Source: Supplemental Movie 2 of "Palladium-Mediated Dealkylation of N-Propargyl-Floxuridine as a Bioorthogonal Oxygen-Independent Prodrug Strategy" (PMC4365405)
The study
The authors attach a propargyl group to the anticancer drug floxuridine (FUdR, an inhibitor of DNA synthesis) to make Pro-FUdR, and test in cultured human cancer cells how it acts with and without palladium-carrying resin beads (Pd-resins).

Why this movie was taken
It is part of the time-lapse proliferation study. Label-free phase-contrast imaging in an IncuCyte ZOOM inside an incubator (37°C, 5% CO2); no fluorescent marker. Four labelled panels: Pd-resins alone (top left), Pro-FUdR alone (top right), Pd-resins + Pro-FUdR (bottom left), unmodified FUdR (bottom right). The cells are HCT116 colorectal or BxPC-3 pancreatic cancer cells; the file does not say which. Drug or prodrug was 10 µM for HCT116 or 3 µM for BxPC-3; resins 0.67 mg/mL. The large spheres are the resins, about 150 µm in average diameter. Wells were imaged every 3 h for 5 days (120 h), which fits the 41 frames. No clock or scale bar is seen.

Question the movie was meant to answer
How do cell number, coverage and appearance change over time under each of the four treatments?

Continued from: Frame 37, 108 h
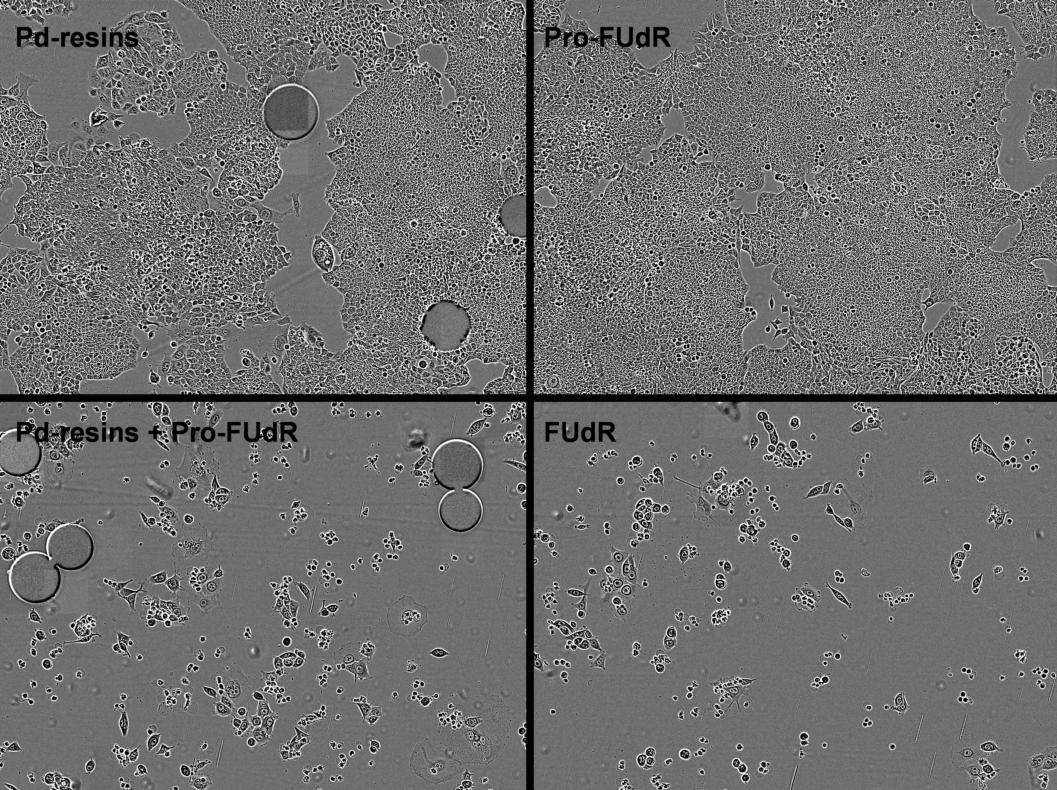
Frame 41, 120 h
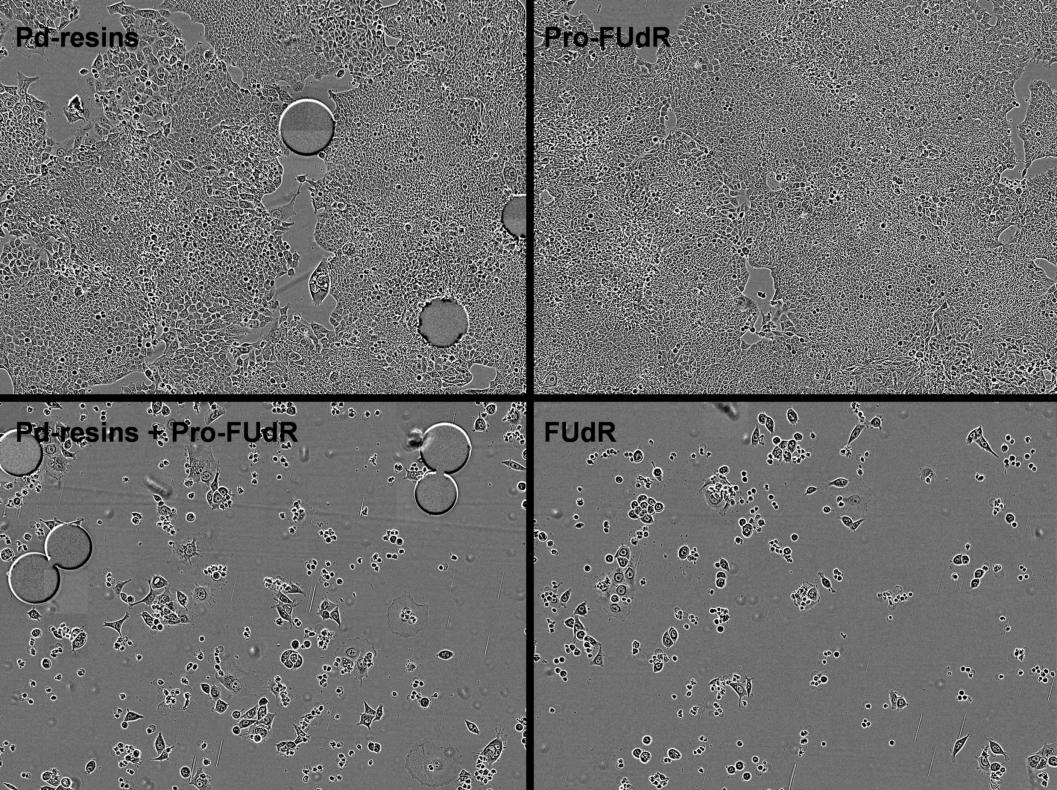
The control populations end the five days nearly confluent, at about 90% (Pd-resins) and 97% (Pro-FUdR), while the treated wells end as a sparse remnant. With Pd-resins alone, cells fill the bare channel mainly from its lower end. Between 117 and 120 h a flat cell's long, thin process and the stray cell at its tip reach the opposite sheet, so the first bridge below the upper resin is only about one cell wide. The large cell or cluster lengthens in the channel by 114 h and then shortens slightly, so it is probably still alive. Pro-FUdR cells seal most of the central opening and narrow the gap along the far edge, with no sign of late activation.

In the combination and FUdR wells, bead-like clusters persist while surviving cells still change shape or put out processes. The widest flat combination cell, which shows several nucleus-like bodies at 111 h, pulls in its whole margin by 114 h and becomes a compact, bristly body; others stay flat. Adhesion and motility therefore outlast proliferation, and no colony recovers.

Palladium and prodrug each permit growth, whereas together they reproduce FUdR's enlargement, slow loss and lack of regrowth, though from a higher and slightly later peak in coverage. This supports extracellular release of active drug, although these images do not measure FUdR, DNA synthesis or death directly.

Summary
Carcinoma cells on plastic divide, keep contact with their daughters and merge islands into a sheet, which depends on S phase having enough dTMP. From other work, thymidine kinase activates FUdR, which then blocks thymidylate synthase and lets dUMP and FdUMP enter DNA (PMC11249241). The propargyl group should prevent this, and palladium should remove it.

All four populations start sparse at 0 h and expand to 30 h, probably because cells past S phase can still divide and stalled cells can still grow. By 45 h, the Pd-resin and Pro-FUdR wells hold expanding islands of small cells, whereas combination and FUdR cells are broad and flat, probably through unbalanced growth; one FUdR island nearly doubles in area from 30 to 45 h without gaining cells. Bead-like clusters, probably dying cells, first appear in a few FUdR islands at about 39–45 h and are widespread by 69 h. From about 57 h the treated islands lose cohesion, and by 96 h mainly scattered survivors remain among the beads. Meanwhile the controls fuse, crowd and reach near confluence by 120 h. Treated survivors still contract, respread and extend processes late in the movie, but found no colony.

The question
With Pd-resins alone or Pro-FUdR alone, coverage rises throughout, to about 90% and 97%, and small cells pack into nearly continuous sheets (69, 96 and 120 h). With FUdR, coverage rises from about 12% to 30%, stalls near 45 h and falls to about 23%, as cells flatten, separate, and become rounded or spindle-shaped. The combination starts at the same coverage but climbs to about 46% at 48–54 h before falling to about 31%. A lag while drug is released could explain the higher, later peak, but so could field differences: in the paper's companion movie the two wells peak at similar coverage.

The movie answers the question clearly for coverage and appearance, best at 69 and 120 h. It answers only partly for cell number, because dense sheets and beads are hard to count, and there is no untreated well. Drug release, arrest and death are inferred, from one field per treatment.

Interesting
First, a few combination cells become extremely flat with wide margins; some persist to 120 h, but the widest, with several nucleus-like bodies, contracts at 111–114 h. They could be senescent or polyploid survivors able to cause relapse. Very flat cells also occur without drug in the Pd-resin well, so the shape alone is not a drug effect. The state is a guess; senescence-associated β-galactosidase, DNA content and drug washout would test it.

Second, one very large cell or cluster in the Pd-resin well is there from 0 h with a broad lamella and many internal bodies. It retracts and respreads, rounds up from 48 to 57 h, joins the sheet edge by 81 h and lies elongated in the channel at 120 h. It may be a polyploid giant cell or one cell enclosing others. It is probably alive, but its identity is uncertain; its presence at the first frame and single occurrence give no link to palladium. Nuclear and membrane labels would resolve it.

Third, combination cells far from visible resins decline at least as much as those nearby: from 51 to 96 h coverage falls by about a third beyond roughly 450 µm and about a fifth beside them. This suggests that active drug spreads through the medium, though resins outside the field and resin movement could hide a gradient. I am moderately confident; fixed resins, distance-resolved tracking and transfer of resin-conditioned medium, with FUdR measured, would test it.

